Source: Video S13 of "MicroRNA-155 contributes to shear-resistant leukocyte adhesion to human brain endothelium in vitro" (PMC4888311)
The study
The authors alter microRNA-155 levels in a human brain endothelial cell line (hCMEC/D3), with or without inflammatory cytokines, and test how leukocyte lines (Jurkat T cells, THP-1 monocytes) interact with it under flow.

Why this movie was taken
It is one condition of the flow assay. By its caption, Jurkat cells are drawn over hCMEC/D3 cells given a control scrambled anti-miR and TNFα + IFNγ (1 ng/ml, 24 h). This is unsure: the same caption is also given to the next file, and the text cites this file with the pre-miR, cytokine-treated set, so leukocyte type and transfection may differ. Green is CMFDA dye in the leukocytes; the endothelium is not labelled. Yellow arrowheads are added annotations. Single panel, 10x objective, field 640 × 480 µm. Stated protocol: 0.5 dyn/cm² for 5 min, then 1.5 dyn/cm² for 30 s; 40 images per min (1 phase-contrast and 1 FITC), 5.5 min recording. No clock is printed.

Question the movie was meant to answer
How do the labelled leukocytes behave on the endothelial layer during low flow and after flow is raised, and how many, if any, stay in place?

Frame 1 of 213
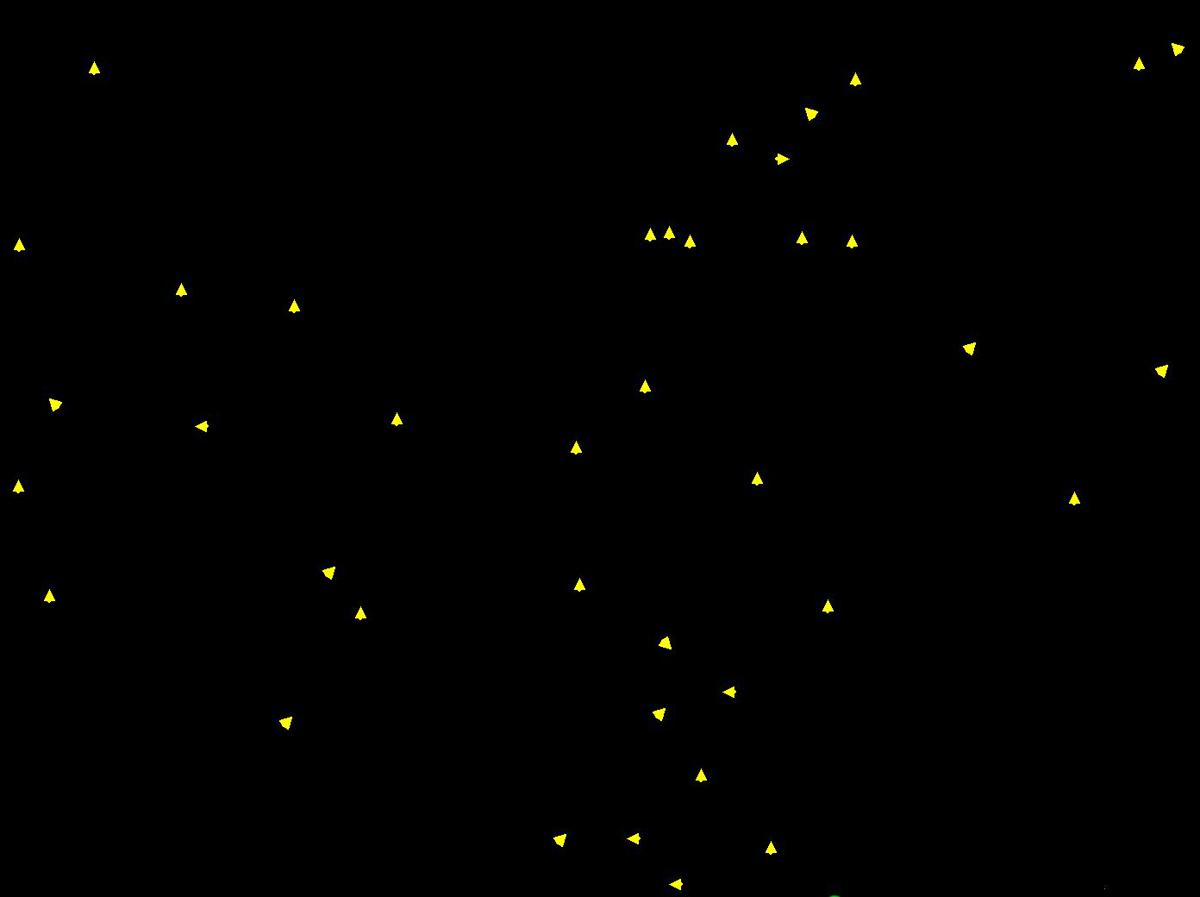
The system is an inflamed model of the blood-brain barrier wall: a monolayer of human brain endothelial cells (hCMEC/D3), unlabelled and so invisible here, with CMFDA-loaded leukocytes drawn across it, probably Jurkat T cells, though the file's captioning leaves cell type and transfection uncertain. In other work, TNFα and IFNγ make brain endothelium display more VCAM-1, ICAM-1 and chemokines. Leukocyte integrins such as VLA-4 (α4β1) and LFA-1 bind VCAM-1 and ICAM-1, so a passing cell can be captured, slowed and arrested. MicroRNA-155 is induced by the same cytokines, and the study asks whether changing its level shifts this adhesiveness. Low shear (0.5 dyn/cm²) gives bonds time to form; the later step to 1.5 dyn/cm² should test which bonds hold under greater drag.

At this moment the endothelium has essentially no leukocytes on it. The only clear CMFDA signal is a sliver of one cell at the lower edge of the field, and a single frame cannot say whether it is moving or attached. The nearly 40 arrowheads point to places with no cell yet, so they probably mark where leukocytes will later be held. The assay therefore starts from a nearly bare surface, and cells that appear later will have arrived during the recording.

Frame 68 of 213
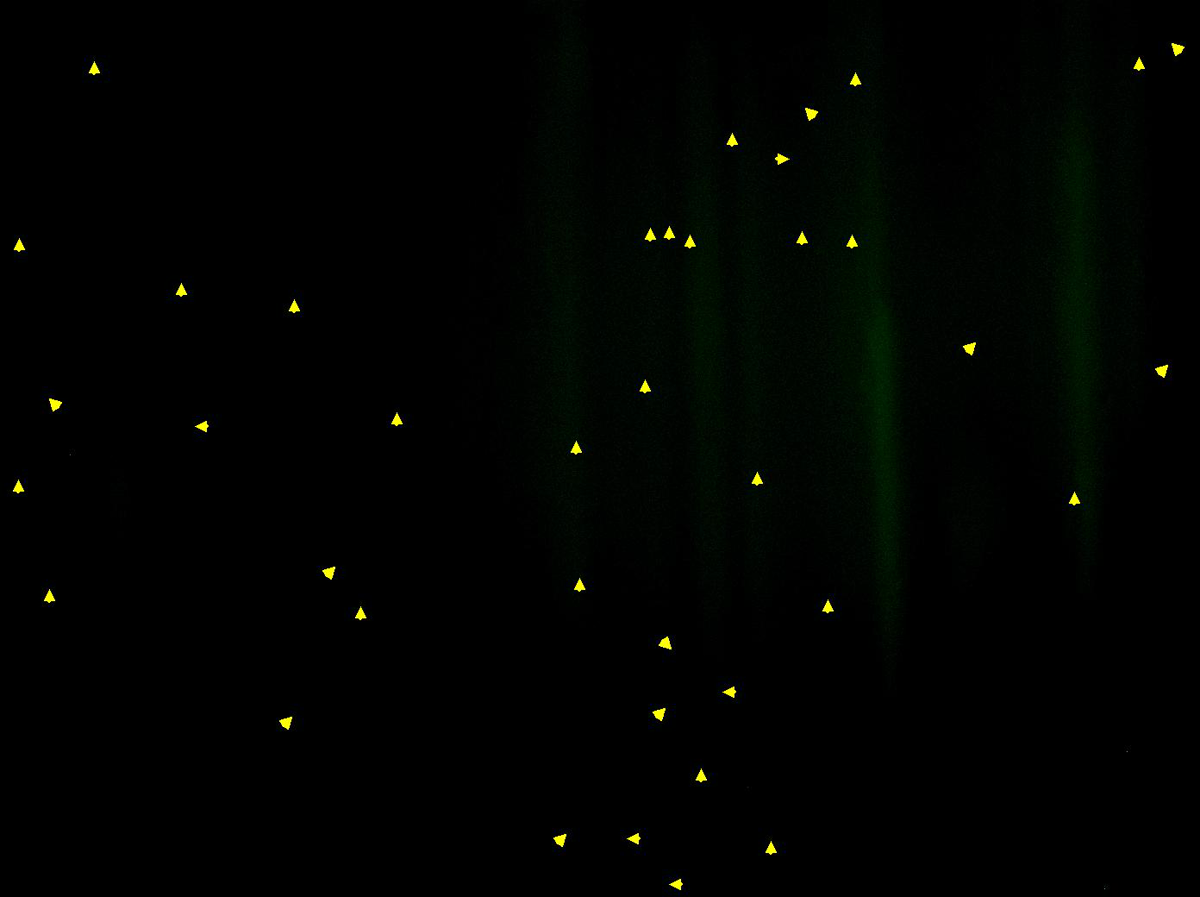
Leukocytes are now being carried past the inflamed endothelium, but none is visibly held on it. The surface stayed bare for roughly the first 1.5 minutes, and traffic has only just begun. The CMFDA signal forms several broad, faint streaks, nearly parallel and some spanning more than half the field, with no compact cell body. Each streak is probably one or more cells smeared along the flow during a single exposure. Their softness suggests cells above the focal plane, out of reach of VCAM-1 and ICAM-1. One frame cannot give the flow direction.

If frames are evenly spaced over the stated recording, this is about 1.7 minutes in, still at low shear. Capture first needs a cell to touch the wall, so the lack of arrests may reflect few contacts rather than weak endothelial adhesiveness.

The cell at the lower edge in the first frame was gone by the next one, so it was not stably attached there. Every arrowhead site is still empty, which fits their marking later arrests.

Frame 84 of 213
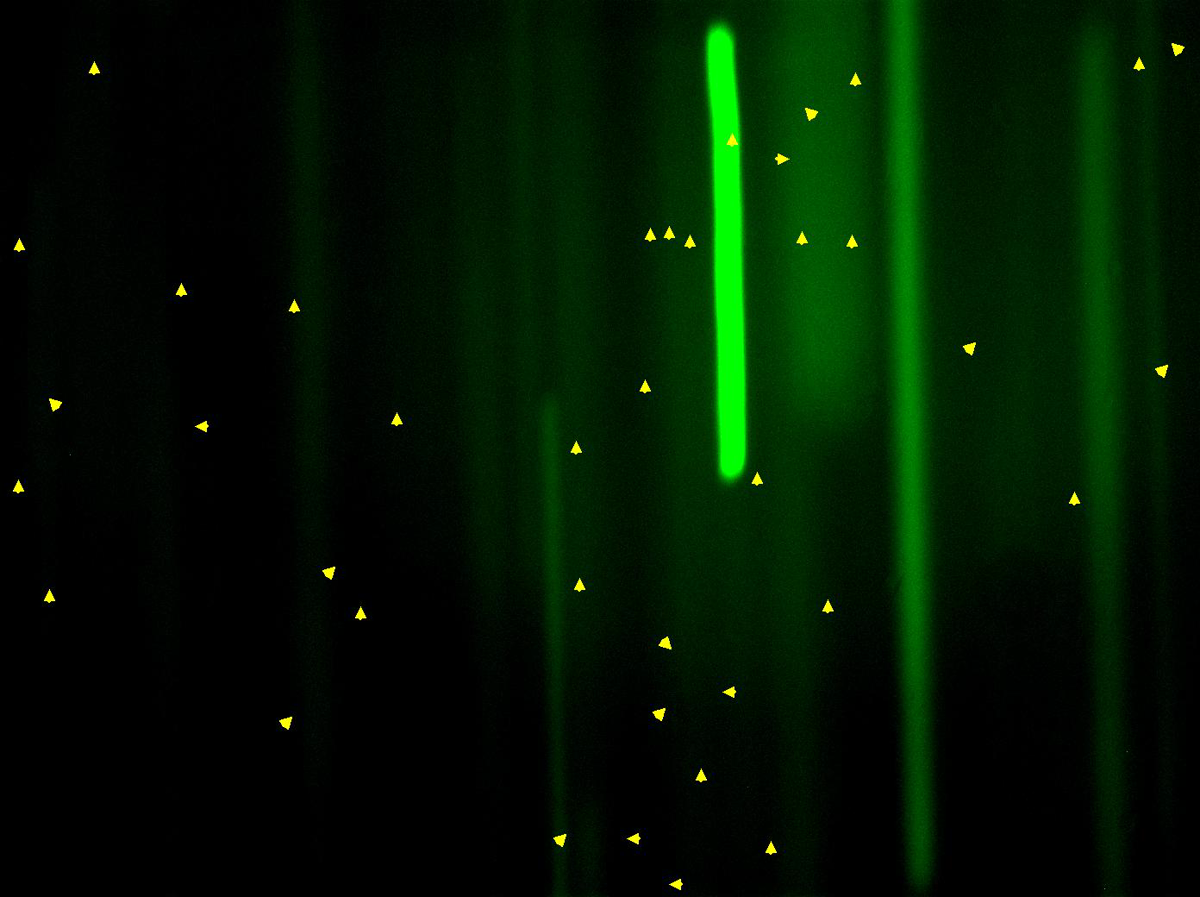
More leukocytes are now reaching the inflamed endothelium, and some travel close to it, but none has been captured. CMFDA streaks have become more numerous and brighter over a rising diffuse glow, so more cells are probably passing at several heights above the monolayer.

The brightest streak is sharp-edged and about 14 µm wide, roughly one leukocyte across, so this cell probably runs near the focal plane and the endothelial surface. It covered about 230 µm in one exposure, while a softer neighbour covered at least twice that. This fits laminar flow, which is slowest at the wall; brief tethers to VCAM-1 or selectins could also slow a cell, but the saturated signal would hide short pauses, so rolling is not shown.

No streak leaves a stationary cell behind, and every arrowhead site still lacks one. Cells are thus probably getting near enough for contact, the step that was scarce earlier, without yet forming lasting integrin bonds.

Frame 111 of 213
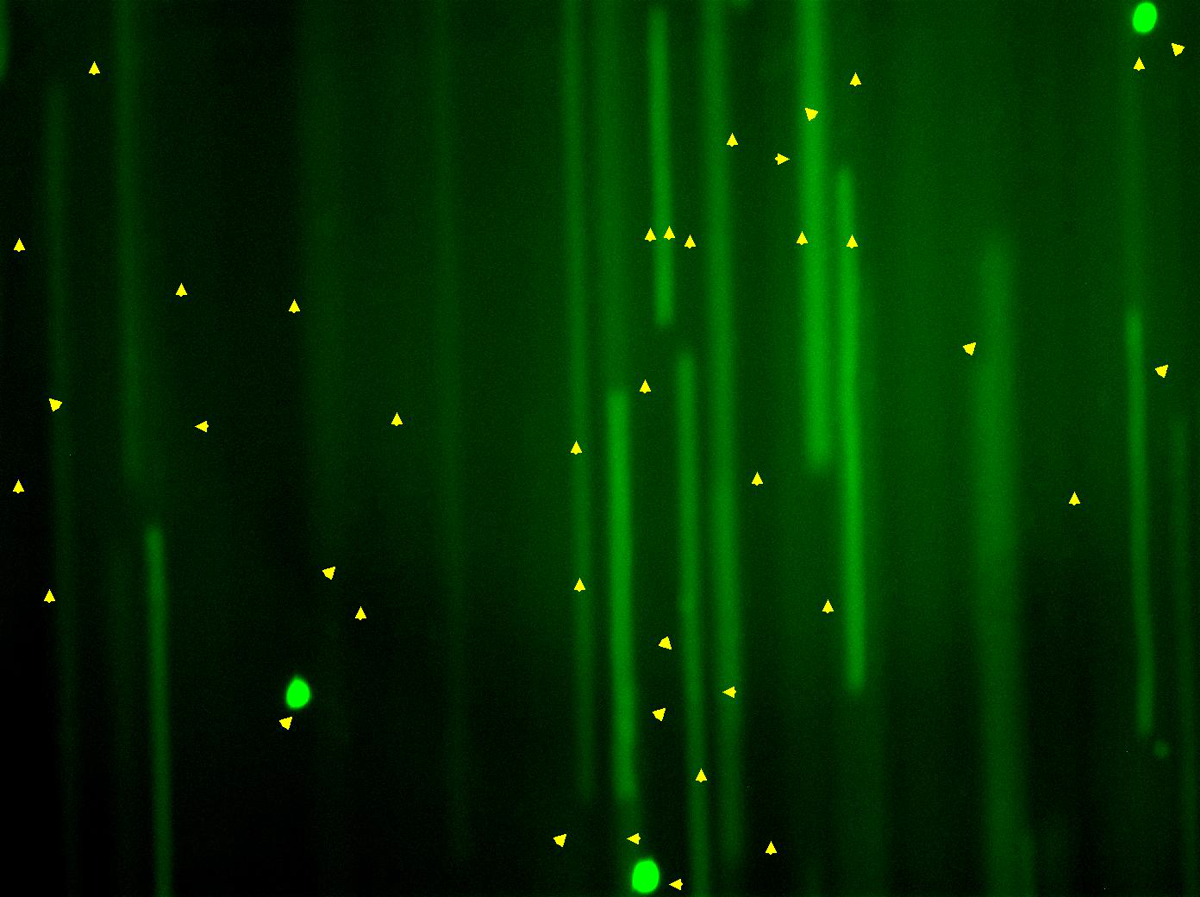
The inflamed endothelium has captured its first leukocytes. Two compact, CMFDA-bright cells, each about 15 µm across, now sit beside arrowheads and have held their places for roughly 14 seconds if frames are evenly spaced, while neighbours still streak past. One first appeared with a short tail, settled a few micrometres further along the flow axis, then stayed put. It was thus probably braking on tethers before arresting, and the shift suggests flow runs toward the lower edge.

Firm arrest probably means chemokine-activated VLA-4 or LFA-1 has bound VCAM-1 or ICAM-1, though the movie does not identify the bonds. A third compact cell near the upper edge is newly there, so its arrest needs confirmation.

Traffic has also increased, giving more chances for contact, so these captures need not reflect a stickier endothelium. Most passing cells are still not retained. The matching sites support reading arrowheads as marks of later arrest; shear should still be low, so bond strength is untested.

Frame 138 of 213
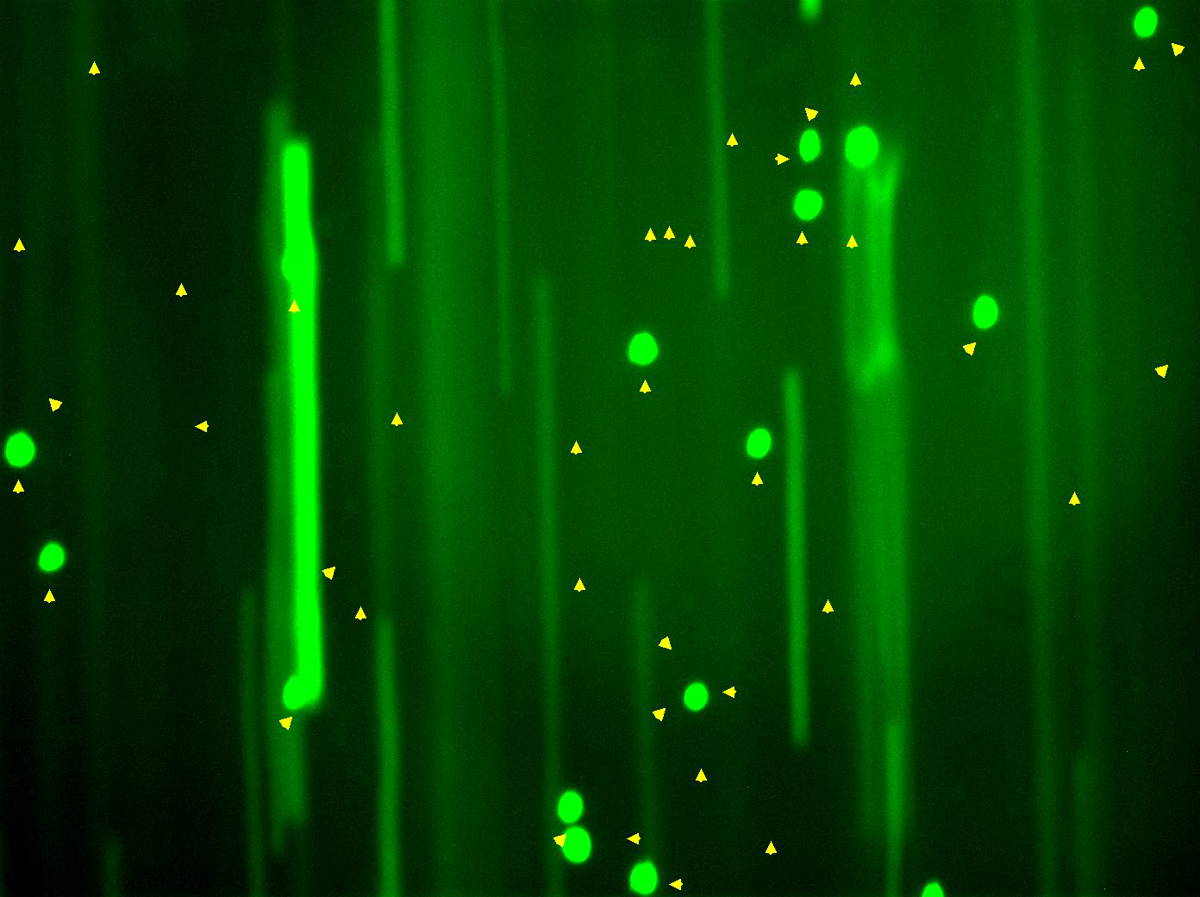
Capture has moved from rare to frequent: about 15 CMFDA-labelled cells now sit on the endothelium, up from three, within roughly 42 s if frames are evenly spaced. The upper-edge cell has stayed, confirming its arrest.

Several cells braked before stopping. One in the upper arrowhead group crept about 30 µm in some 9 s, then held, and others slid 10–15 µm. All moved toward the lower edge, strengthening that flow direction. Such slow travel probably reflects short-lived VLA-4–VCAM-1 bonds, which in other work can tether cells before the integrin is activated (PMC3410440), with activation then locking the cell. The holding cells stay rounded, with no obvious spreading.

Not every contact lasts: a short-tailed cell near the upper left arrowhead came and went within seconds, so arrowheads may not all mark lasting arrest. One newcomer stopped against the upstream side of a held cell, perhaps slowed by it.

Accumulation under presumably low shear reflects supply as well as adhesiveness; bond strength remains untested.

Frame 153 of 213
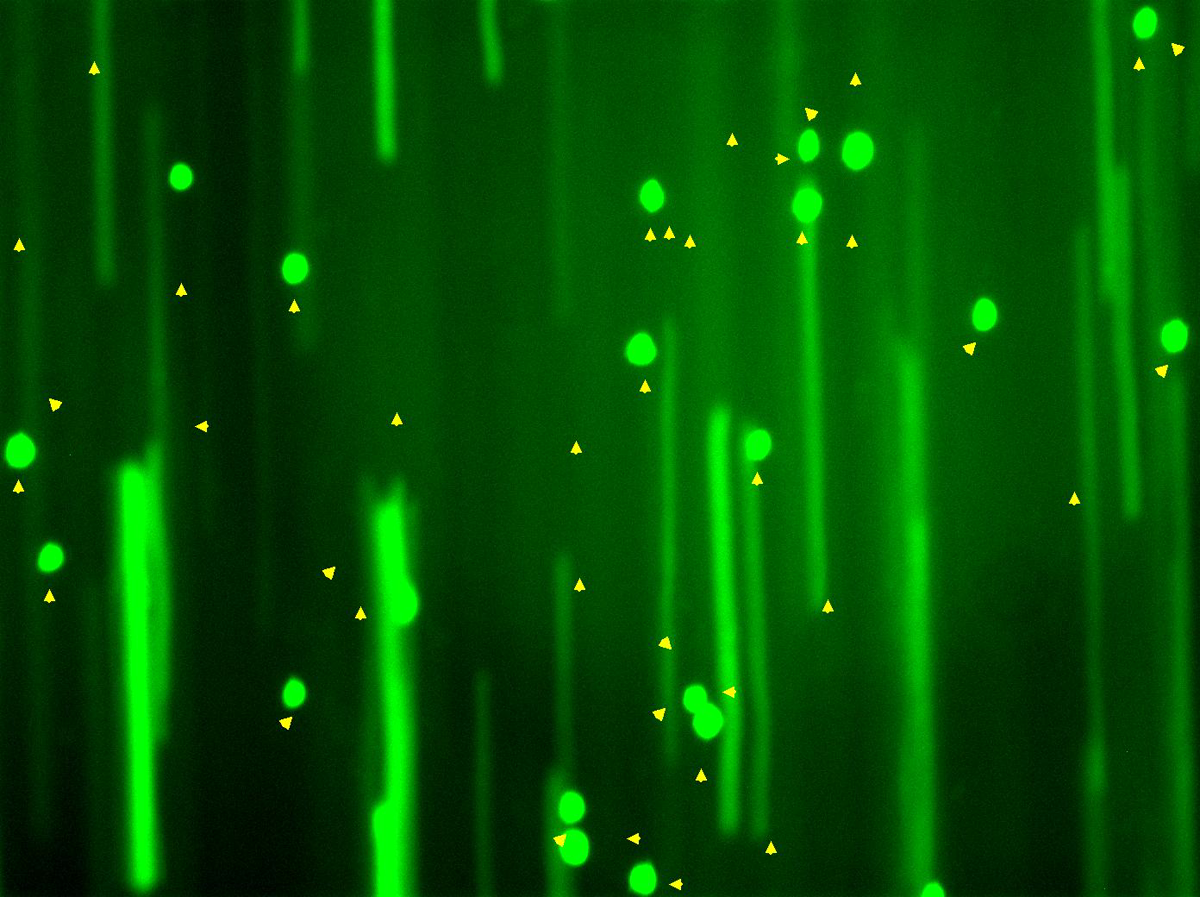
The endothelium keeps adding leukocytes while holding the ones it has: about 20 CMFDA-labelled cells are now held, up from about 15, and no clearly arrested cell has been lost in roughly 23 s, if frames are evenly spaced. So, once formed, the adhesions resist low-shear drag.

The newcomers show different degrees of braking. One above the central arrowhead cluster slid about 25 µm, then stopped. Another, near the upper left, crept some 8 µm over about 19 s, so its bonds probably still turn over at the rear while new ones form ahead. In the lower centre, a cell touching a held cell's upstream side apparently passed it and stopped just downstream, so that neighbour slowed it at most briefly.

Other contacts fail: a cell beside the held one near the left edge, and one just upstream of the lower-centre pair, soon left. Perhaps these lacked enough activated VLA-4 or LFA-1, or landed where ligand was sparse. The held cells remain rounded, and resistance to raised shear is untested.

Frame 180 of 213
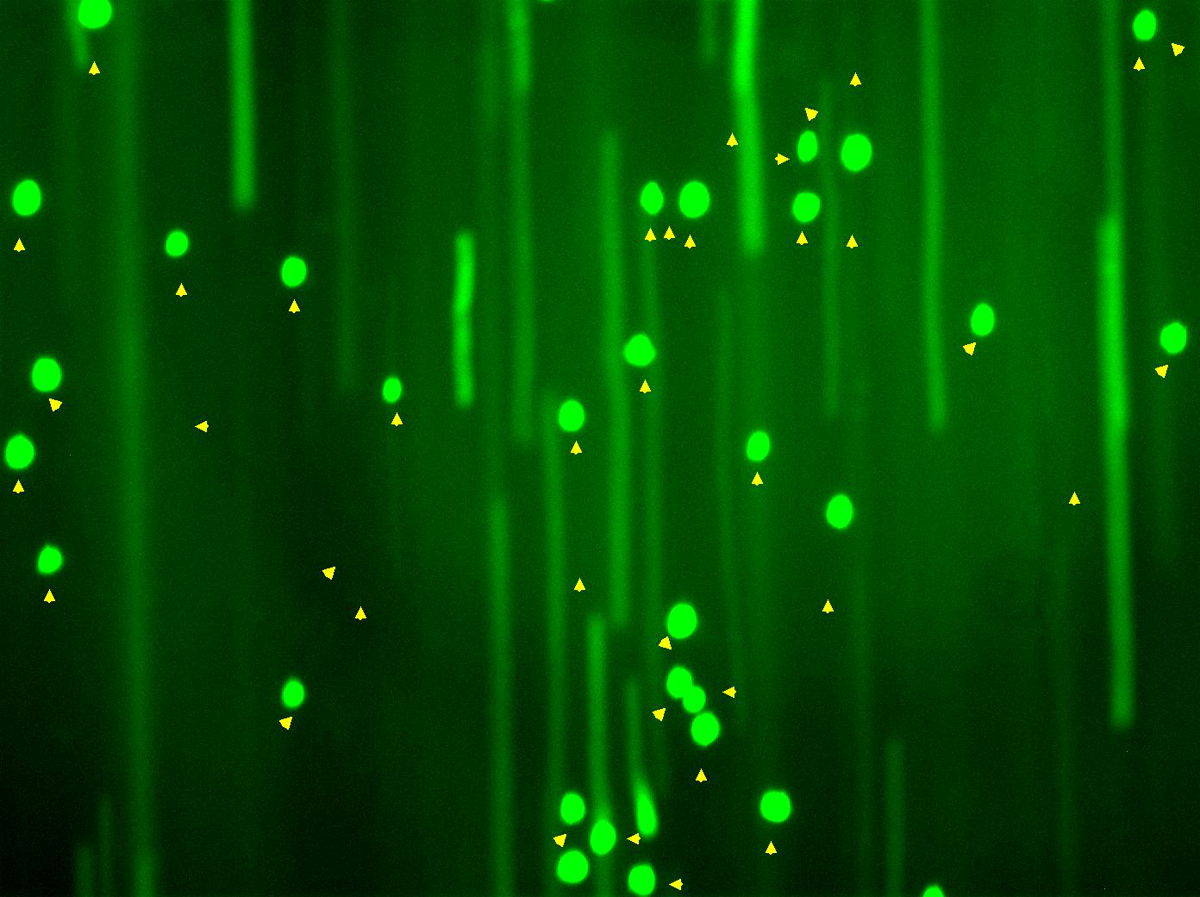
The endothelium has kept capturing leukocytes and now holds about 31, up from about 20, over roughly 42 s if frames are evenly spaced; shear should still be low. Most cells held earlier remain, so capture outpaces detachment, though continuing traffic also feeds the rise.

Capture is graded. The creeping cell near the upper left moved about 30 µm in some 14 s, then slowed to only a few micrometres over the next 28 s. A newcomer right of centre slid about 15 µm before holding. Such slowing would fit new integrin bonds forming faster than rear bonds break, perhaps as chemokines activate VLA-4 or LFA-1.

Arrest is not always fixed: one cell of the lower-centre pair, held earlier, drifted about 10 µm downstream, so its bonds probably turn over under load. Newcomers cluster beside held cells, perhaps from slowed local flow or ligand-rich endothelium. Some compact cells still came and went within seconds. Resistance to raised shear remains untested.

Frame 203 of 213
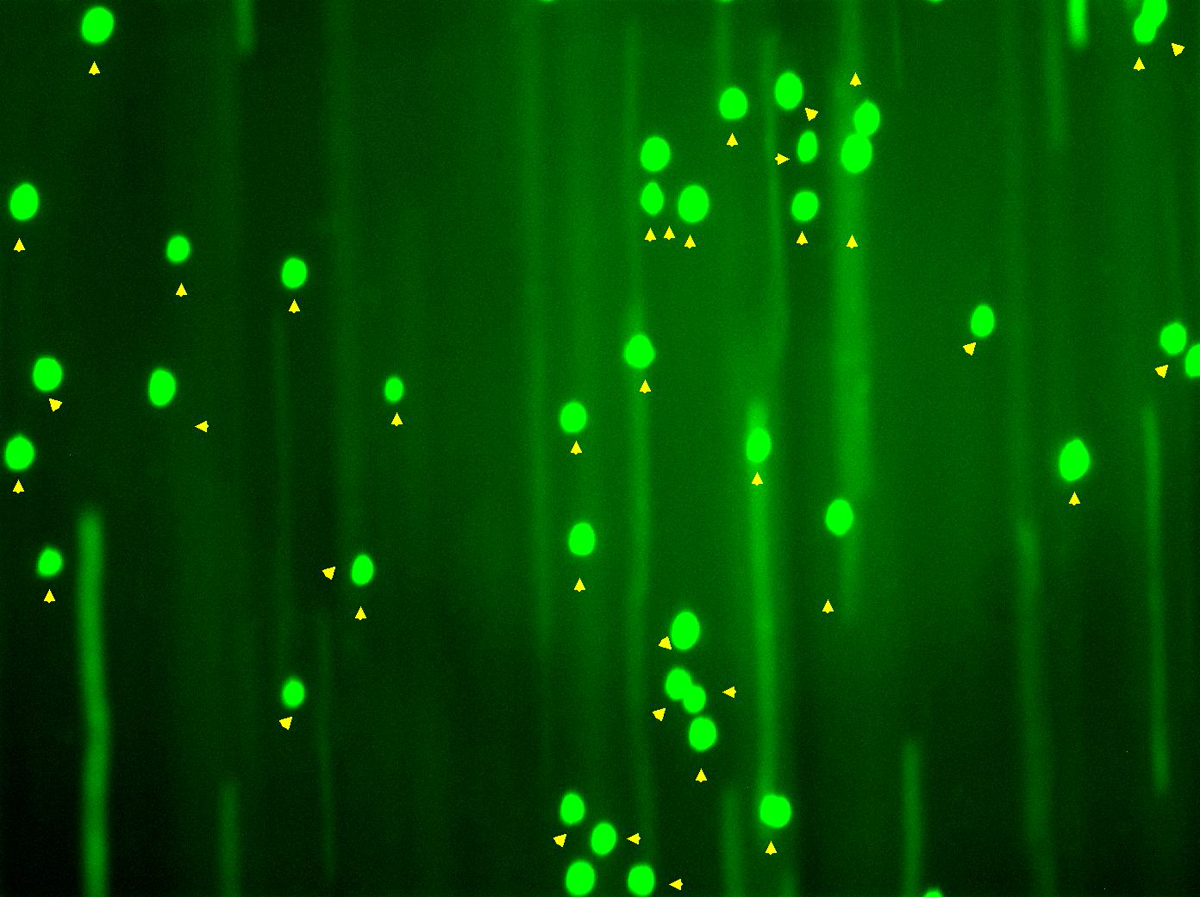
The endothelium keeps recruiting, holding about 40 leukocytes, up from about 31, in roughly 36 s. Capture still involves braking: a bright cell on the right, smeared only about 65 µm when free cells streaked much further, then stopped. Another, in the upper arrowhead group, slid about 45 µm in some 9 s and came to rest against a held cell's upstream side. Near the upper left, a newcomer met a held cell without dislodging it, then probably lodged some 75 µm downstream.

Evenly spaced frames would put the planned shear rise near frame 194, some 15 s ago, but passing cells do not show it: their streaks keep a typical length near 165–170 µm and are just as numerous, where a threefold rise should make them much longer and fainter. Shear is thus probably still low, and shear resistance untested. Nearly all established cells have stayed, a few creeping 3–7 µm, as if integrin bonds renew under load.

Twice, all streaks became beaded together for a single frame, suggesting pulsing flow rather than individual rolling, though flickering light could look similar. A recent arrival at the lower edge left just after the first, so a pulse may have broken its young bonds.

